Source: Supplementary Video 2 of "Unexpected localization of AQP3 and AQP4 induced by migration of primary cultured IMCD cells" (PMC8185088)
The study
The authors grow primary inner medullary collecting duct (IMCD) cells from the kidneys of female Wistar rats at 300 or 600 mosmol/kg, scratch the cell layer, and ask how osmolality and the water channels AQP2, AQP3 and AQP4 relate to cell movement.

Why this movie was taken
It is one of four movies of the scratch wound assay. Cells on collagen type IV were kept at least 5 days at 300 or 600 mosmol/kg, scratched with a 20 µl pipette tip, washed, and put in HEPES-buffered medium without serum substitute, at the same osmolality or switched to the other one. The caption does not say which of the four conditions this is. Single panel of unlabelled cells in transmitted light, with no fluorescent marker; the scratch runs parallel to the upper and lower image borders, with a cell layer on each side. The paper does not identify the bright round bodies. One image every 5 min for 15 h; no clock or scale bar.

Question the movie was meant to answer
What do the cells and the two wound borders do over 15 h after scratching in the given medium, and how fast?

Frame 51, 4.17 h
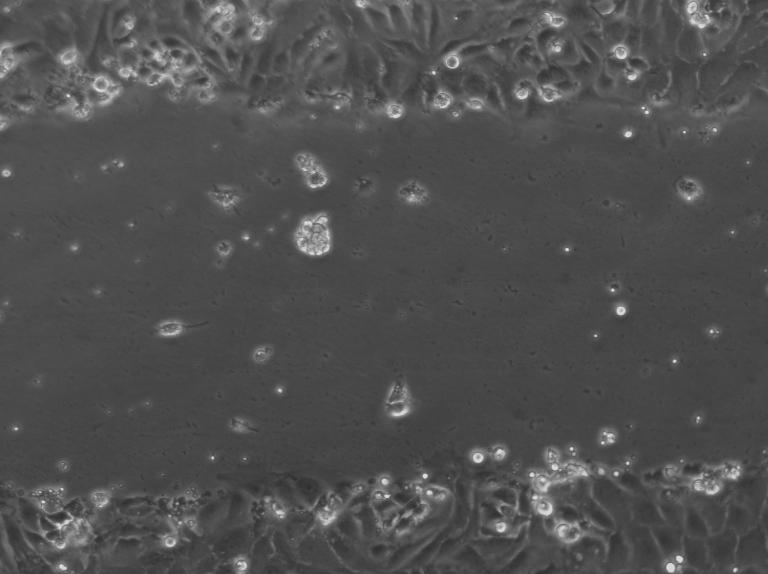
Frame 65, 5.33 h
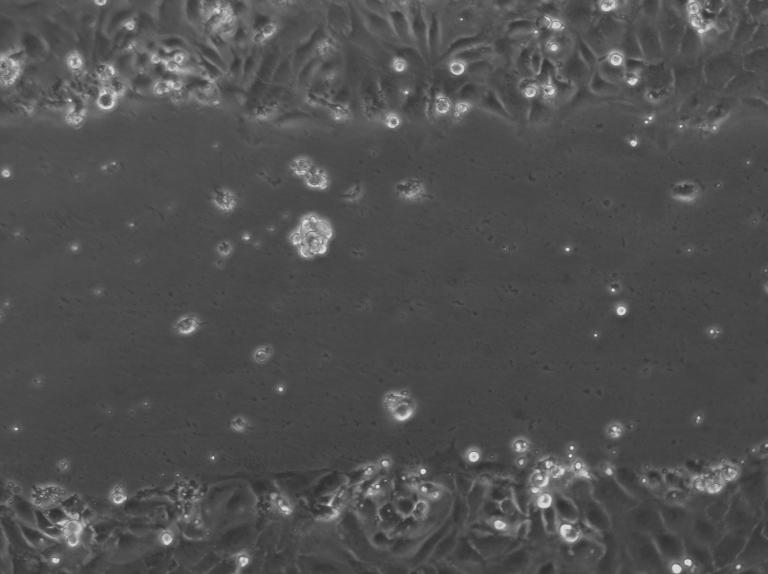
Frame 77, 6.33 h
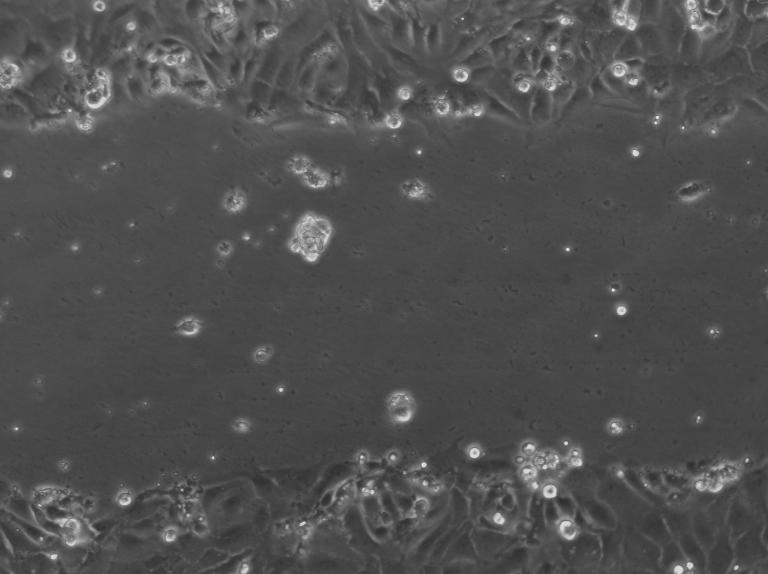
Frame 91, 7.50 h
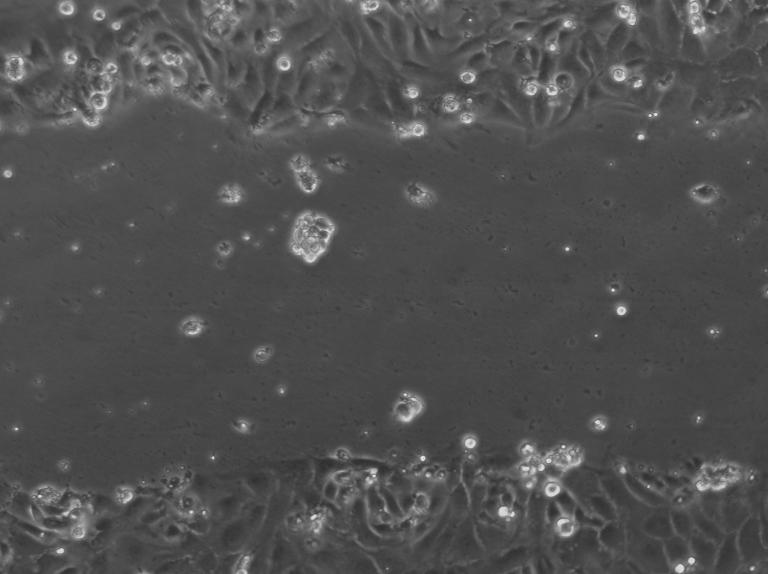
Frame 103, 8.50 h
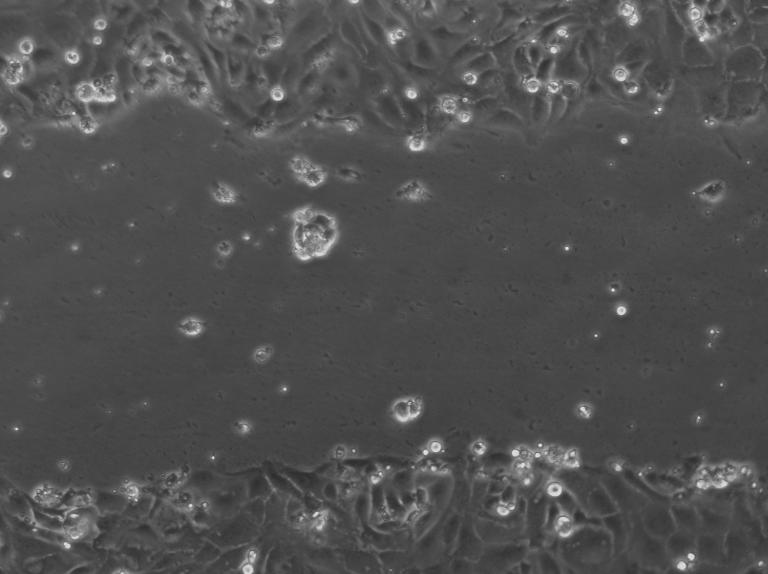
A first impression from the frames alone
Isolated cell cluster enlarges and forms lasting dark compartments divided by bright ridges. Seen: the cluster is a compact bead of small round cells at first, broadens from about 4 h, and from about 8 h shows smooth dark compartments under a continuous bright rim that persist to the end; the notes put its final area at about twice the start. Known: polarised collecting duct cells can transport fluid and form lumens. Inference: it may be repolarising into a lumen-bearing cyst or dome. Flattening, swelling or vacuolation could look the same. One small cell joining is too little to explain the gain.

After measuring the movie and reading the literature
Loose clump of kidney cells settles and widens
One clump of rat kidney duct cells left in a scratch wound stopped drifting after about four hours and then doubled its footprint, probably by sticking to the dish and flattening; its dark patches could not be shown to be fluid-filled cavities.

No available test can show directly whether the dark compartments are cavities: there is no height, junction, polarity or dye information. The event was seen in one cluster in one of four movies. Of 28 free bodies followed from about 4 h to the end, only this one doubled in area.

What is seen is clear. The clump of round bright cells drifts 20, 18, 8 and 5 px in the first four hours, with no net growth (1,518 to 1,517 px²). A fit places the change at 4.2 h. The footprint then rises to 2,230 px² at 8 h, nearly stalls from 8.5 to 10.5 h, and reaches 3,151 px² at 15 h. The gain is 1.7 to 2.6 fold depending on how the edge is drawn. Background and nearby debris are stable, so drift, focus and display are poor explanations. Dark pockets appear from about 6.5 h and remain present, but shift and change shape.

The cause is inferred. I favour attachment and flattening, at about 65%. Growth begins close to the end of drift, brightness falls as area rises (66 to 46), and a broad striated rim and angular outline develop. Several results weaken this. Other bodies in the wounds stayed in place for hours without widening; most are single cells or debris, so they are not matched clusters. The pockets have the grey level of cell bodies in the lower layer but are darker than the 1st percentile of the upper layer. A rounded mass stays on top.

The lumen reading is not supported, but not excluded (about 12%). The pockets are several, peripheral and mobile, and no single cavity grows. Their grey level does not decide it: the only lumen-like comparison, a smooth body in Video 1, is brighter than the bare wound but not brighter than its own layer, and is unidentified. Swelling or vacuolation is about as plausible or slightly more so (18%), since a small body near the lower layer becomes a dark-centred ring.

The paper does not describe the event. It reports that first-row cells cover more area after scratching, which concerns the layer edge. The nearest opened paper, PMC5691206, shows deposited sarcoma aggregates spreading over 15 h. What remains is one example in primary collecting duct cells, with no claim about other clusters. A z-stack with ZO-1, nuclei and an impermeant dye, on several clusters, would decide.

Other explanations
(1) Lumen, cyst or dome, about 12%. For: smooth compartments under a rim, and duct cells can transport fluid. Against: pockets are multiple, peripheral and shifting, with no single growing cavity; they are darker than cell-free background. The intended comparison is weak: a smooth round body in the Video 1 layer is brighter than the wound background (76-84 against about 67) but equal to or darker than its own layer (81-86), and is unidentified. Grey level therefore does not exclude a lumen. In one MDCK system lumens polarised on day 2-3, a weak comparison. (2) Vacuolation or swelling, including dying cells, about 18%. For: a small body near the lower layer ends as a dark-centred ring with a bright crescent (minimum 56), so a dark interior needs no multicellular lumen; falling brightness also fits swelling. Against: growth lasts 11 h after a 4 h lag, with a striated rim and continuing movement; simple passive osmotic swelling should be faster. (3) Recruitment or division as main cause, about 4%. For: small cells touch the edge. Against: growth is mostly gradual, no division was seen, and the authors call the cells non-proliferating. Cells could not be counted. (4) Focus or display artefact, about 1%: stable background and unchanged nearby debris.

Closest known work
Nearest: PMC5691206 (passages opened): sarcoma aggregates placed on fibronectin spread by a monolayer growing around the aggregate, imaged at 0, 5, 10 and 15 h. Same: a free aggregate enlarges over 15 h on an adhesive surface. Differs: cell type, matrix, deposited aggregates, n up to 48 and a clear surrounding monolayer, which is not clear here. What is left as new: one example in primary collecting duct cells on collagen IV after a scratch, with mechanism untested. PMC8016639 (passages opened): MDCK clusters polarise with soluble matrix on day 2-3, not without; gel culture from single cells. PMC10690596 (passages opened): MDCK domes over fluid in highly confluent layers after about 3 days. PMC4149355 (abstract only): MDCK lumen by sheet folding under collagen gel. No closer case found.

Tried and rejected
First segmentation failed from a wrong start position, redone at three thresholds. Registration of a nearly blank strip was unusable because moving specks dominated it. My first use of the Video 1 body as a lumen control was withdrawn as it is not brighter than its own layer. A match of pocket grey level to both cell layers failed for the upper layer. My earlier statement that growth was steady was corrected: there is a near-plateau at 8.5-10.5 h. Of 51 free bodies, 23 were lost by the tracker and are not in the count. The x1.28 and x1.40 bodies in Video 1 touch neighbours and are not taken as repeats. The osmotic condition could not be read from Fig 4. Cells in the cluster could not be counted.

